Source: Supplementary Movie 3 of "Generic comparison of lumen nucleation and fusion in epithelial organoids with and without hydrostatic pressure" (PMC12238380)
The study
The authors compare how fluid-filled cavities (lumens) arise and change in three cultured systems, MDCK cysts, mouse pancreatic spheres and a mouse epiblast model, grown from controlled starting cell numbers in microfabricated wells.

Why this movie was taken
It is part of the description of the earliest stage of pancreatic sphere growth. Cells were dissociated from E13.5 CD1 mouse embryo pancreases, used without passaging, seeded in microwells, covered with Matrigel and cultured in medium containing B27, FGF2 and the ROCK inhibitor Y-27632. No perturbation is described beyond this standard culture. Imaging is live phase contrast, in grey, with no fluorescent marker, so junctions and lumens are not labelled. Single panel. The printed clock is in hh:mm, from 00:00 to 06:30; 14 frames, which would fit about 30 min per frame (interval inferred, not stated). Scale bar 5 µm.

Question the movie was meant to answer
What do pancreatic cells do during the first hours of sphere growth, and does a lumen appear, and if so when and where?

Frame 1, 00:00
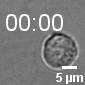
The system begins as a single progenitor-type cell from an E13.5 mouse pancreas, stripped of its neighbours and so of the contacts that normally tell it which side is apical. In the embryo, such epithelial cells join through cadherin-based adhesions and tight junctions, face the matrix basally, and send apical membrane and ion transport toward a shared lumen, where water follows. In a sphere this order must be rebuilt: Matrigel supplies laminin-rich basal cues, FGF2 probably supports growth, and the ROCK inhibitor lowers actomyosin contractility, which in other dissociated epithelia helps isolated cells survive. The movie asks whether a cavity can arise in the first hours, and whether it needs a cell–cell contact to form at.

At the start, the cell is rounded, about 11–12 µm across, with a smooth, phase-bright rim and no spread lamella or protrusion, as expected of a cell still detached and held by its cortex. Its interior is granular, probably organelles and nuclear texture, and no dividing contact crosses it, so I read it as one cell, although a partner stacked above or below cannot be excluded. No distinct fluid-filled cavity is evident. Polarity cannot be judged without markers.

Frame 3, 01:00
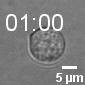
The cell stays single and rounded through its first hour, with no neighbour to build a junction against and no evident lumen. It already widens slowly, from about 11.2 to 12.1 µm, without a cleavage furrow or dividing contact. Early water uptake as the cell recovers from dissociation would fit, though its halo also weakens, so a change of focus may account for part of the gain. The granular interior is arranged differently at each time point, which fits organelles being moved around in a living cytoplasm, though rotation of the cell or refocusing could also reshuffle the pattern. The small pale patches do not persist as one growing compartment, so I do not read them as vacuoles or a cavity.

The cell does not migrate: its apparent 4 µm shift in the first half hour is shared by the surrounding background, as is most of the roughly 1 µm shift in the second, so the field moved and the cell stayed in place. This fits the absence of any lamella or bleb. Its slightly angular edge was already there at the start, so it does not show new adhesion.

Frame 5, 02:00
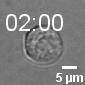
The cell is still single and rounded, but it is reorganising inside and keeps widening slowly. Its diameter goes from about 12.1 to roughly 12.7 µm, with the gain already present at 01:30. If real, this could be water uptake or growth as the cell recovers from dissociation, or a flattening of the cell. A focus shift could also produce it, since the rim on one side has softened.

The granular cytoplasm becomes uneven. At 01:30 the granules lie mainly on one side of the cell, beside a smoother area. By 02:00 a rounded, smoother region about 5 µm across sits near the middle, partly outlined by a dark curve. This is probably the nucleus coming into view, with organelles crowded around it. A vacuole is less likely because the region is textured and has no sharp, continuous border. Neither a furrow nor a cell–cell contact is visible, so there is still no convincing lumen or sign of division.

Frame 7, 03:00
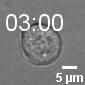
The cell is still single and undivided, and the enlargement suspected earlier now looks more convincing. It reaches about 13 µm across by 02:30 and roughly 13 by 14 µm by 03:00, making it slightly oval. If the cell stayed nearly spherical, its volume would have risen by about a quarter or more in an hour, too fast for biosynthesis alone. Ion-driven water uptake through the plasma membrane is a likely cause, perhaps eased by the softer cortex under ROCK inhibition. Flattening against the substrate, or a focal change, could also widen the profile.

The smooth central region at 02:00 does not persist, which weakens my reading of it as the nucleus. By 03:00 the cytoplasm carries dark clumps near the centre and small bright spots about 1 µm wide, probably organelles or vesicles. Swelling before mitosis is possible, but neither chromosomes nor a furrow can be identified. No cell–cell contact or growing cavity is evident, so the swelling is of the whole cell rather than a lumen.

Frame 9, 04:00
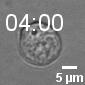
The cell continues to enlarge without dividing, but more slowly, and its cytoplasm is reorganised. Its profile goes from about 13 by 14 µm to nearly 14 by 14.5 µm, which would be 10–15% more volume if it stayed near-spherical. Continued water uptake fits, but flattening could also contribute. One flank moves outward, leaving a slightly angular shoulder with a smoother, granule-poor zone beneath it. This could be local yielding of the cortex or early contact with the matrix.

At 03:30 an oblique dark and bright band about 5 µm long crosses the interior. It resembles a metaphase plate, and the rounded, swollen cell would suit mitosis, but aligned organelles could look the same. By 04:00 the band is no longer recognisable, and neither a furrow nor separated chromosome masses are evident, so mitosis remains a guess.

A compact dark body just under 2 µm across now lies near the cell edge, possibly a dense vesicle or lipid droplet, or debris on the cell. No cell–cell contact or convincing lumen is visible.

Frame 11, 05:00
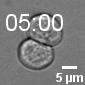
The progenitor has probably divided, giving the system its first cell–cell contact. At 04:30 it is still one rounded cell about 14 µm across without a furrow, but by 05:00 two cells of about 11–12 µm lie pressed together, so the split itself fell between frames. Two such cells hold roughly the volume of one 14 µm sphere, which favours cytokinesis over a neighbour arriving. Two stacked cells slipping apart would also fit these sizes, but the single outline never showed a partner. This strengthens the case for mitosis, though not for the 03:30 band as a metaphase plate.

If this is cytokinesis, enough contractile ring activity survived ROCK inhibition to cut the cell. The sisters meet along a fairly straight interface about 8 µm long, with notches at both ends, and cadherin adhesion is probably beginning there. The dark line contains no rounded pocket, so I see no lumen yet. In MDCK cysts, apical membrane is delivered near the midbody between the first sisters, making this interface the place to watch.

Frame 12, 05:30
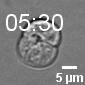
The two cells are compacting into a tight doublet, and a first candidate lumen has appeared at their contact. The pair shortens from about 19 to 16–17 µm, and the notches move apart, so the contact spans roughly 12 µm instead of 8 µm. Growing cadherin adhesion, with lower cortical tension along the contact, would draw the cells together in this way, although rotation of the pair could exaggerate the change.

Near the middle of the contact, an irregular dark pocket about 3 µm across replaces the earlier thin line, while one side of the contact is still a narrow seam. Apical membrane delivery and ion-driven fluid entry could be opening it, and its angular shape suggests little pressure so far. An unsealed gap or an obliquely viewed contact would look similar.

A curved border also crosses the lower cell, leaving a crescent of cytoplasm beside it. This is probably overlap between the cells, but a third cell cannot be excluded.

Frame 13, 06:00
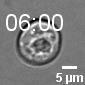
The two cells have probably finished compacting into a near-spherical doublet, and the candidate lumen between them has enlarged. Both notches have vanished and the pair rounds up to about 15 by 16 µm, near the size two 11–12 µm cells would have if merged into one sphere. Growing adhesion along the contact could pull the outline smooth, although a doublet turned to lie partly end-on would also look round.

The irregular 3 µm pocket is replaced by a dome-shaped compartment about 6 by 4.5 µm, near the centre and bordered by a bright rim. If this is the same cavity, apical secretion and ion-driven water entry probably widened it within half an hour. Its broader, more arched wall fits fluid filling, but its lower side is uneven, so pressure cannot be inferred. The interior is mottled rather than clear, so a nucleus or overlapping cytoplasm remains possible. With the seam no longer traceable, I cannot confirm that it lies between the cells, or count them.

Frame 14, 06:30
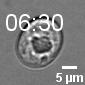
The doublet is probably consolidating its first lumen: the central compartment widens from about 6 by 4.5 µm to nearly 7 by 5.5 µm, roughly half as much area again, its middle becomes more even, and a sharper border encloses it. Its lower wall, ragged at 06:00, now bulges smoothly outward, as expected if ion transport draws in water. Its upper wall, arched at 06:00, is now flatter with a shallow dip, so the cavity is not round; low fluid pressure or cells bulging inward could shape it. The compartment's persistence and clearer edge favour a lumen over a nucleus or overlapping cytoplasm, and in the study's companion movie a compartment of the same look appears in a doublet of two pancreatic cells that meet. A large vacuole is still not excluded.

The doublet lengthens to almost 17 µm, more than this small cavity's growth would explain, so cell swelling or rotation probably contributes. A separate dark body about 2 µm wide lies between the lumen and the doublet's edge, perhaps a vacuole or second small cavity.

The movie therefore supports a lumen appearing at the two-cell stage, within about 1.5 h of the first visible contact. With no visible seam, its intercellular position rests on the 05:30 pocket.

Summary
A dissociated pancreatic progenitor can probably open a lumen only once it has a neighbour: adhesion makes a contact, apical membrane gathers there, and ion transport draws in water. No marker shows these molecular steps here; they are known from other epithelia. The cell stays single, rounded and in place from 00:00, and widens gradually from about 11 µm to roughly 14 µm by 04:00, probably by water uptake, growth, flattening or a mixture, while its granular cytoplasm rearranges. Between 04:30 and 05:00 it probably divides, since two cells of matching combined volume replace it and meet along a straight interface. By 05:30 the pair is compacting, the contact has lengthened, and an irregular pocket about 3 µm across has appeared at it. By 06:00 the doublet is nearly round and a larger compartment occupies its centre. By 06:30 this compartment measures about 7 by 5.5 µm, with a sharp border and one flattened, slightly dipped wall.

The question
The movie answers this partly. This cell enlarges, probably divides and compacts with its sister, and a probable lumen appears at the two-cell stage. The key frames are 05:00 (contact, no cavity), 05:30 (first pocket at the contact) and 06:00–06:30 (enlarging, persistent compartment). Before 05:00 no convincing cavity is seen, which fits a cell–cell contact being needed. In the study's companion pancreatic movie, two cells meet instead of dividing, and a similar compartment is seen only after their contact broadens, so contact may matter more than division; in mouse embryonic stem cell clusters, contact places the apical site without division (PMC9753465). Points still open: the split falls between frames, though the movie's own title calls it cell division; the seam is lost after 05:30, so an intercellular position is inferred; and without apical or junction markers, a large vacuole remains possible. Each route is shown by only one example.

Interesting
The cell's volume may roughly double before it splits, if it stays near-spherical. Swelling at mitotic entry is usually 10–30% within minutes (PMC7423972), so it could not explain this alone; recovery from dissociation could contribute. I am fairly sure the profile widens, but unsure that volume does, because the focus also changes. Confocal volume measurement with a cell-cycle reporter, with and without ion-transport inhibitors, would test it.

The doublet rounds up and its contact lengthens from about 8 to 12 µm within half an hour, despite ROCK inhibitor. Adhesion, or remaining myosin activity, could drive this compaction. I am fairly sure of the shape change, though rotation contributes uncertainty. E-cadherin blocking, blebbistatin and inhibitor washout would separate these causes.

The compartment's cross-section grows about fourfold from 05:30 to 06:30, yet it does not become round, and a 2 µm dark body lies beside it at 06:30. Low pressure could leave it uneven, and the body could be a second lumen or a vacuole. In the companion movie the compartment's apparent size rises and falls between frames, so rotation or focus may exaggerate growth here too. My confidence is low. Podocalyxin and ZO-1 imaging in 3D would identify both compartments, and puncturing the lumen would test pressure.

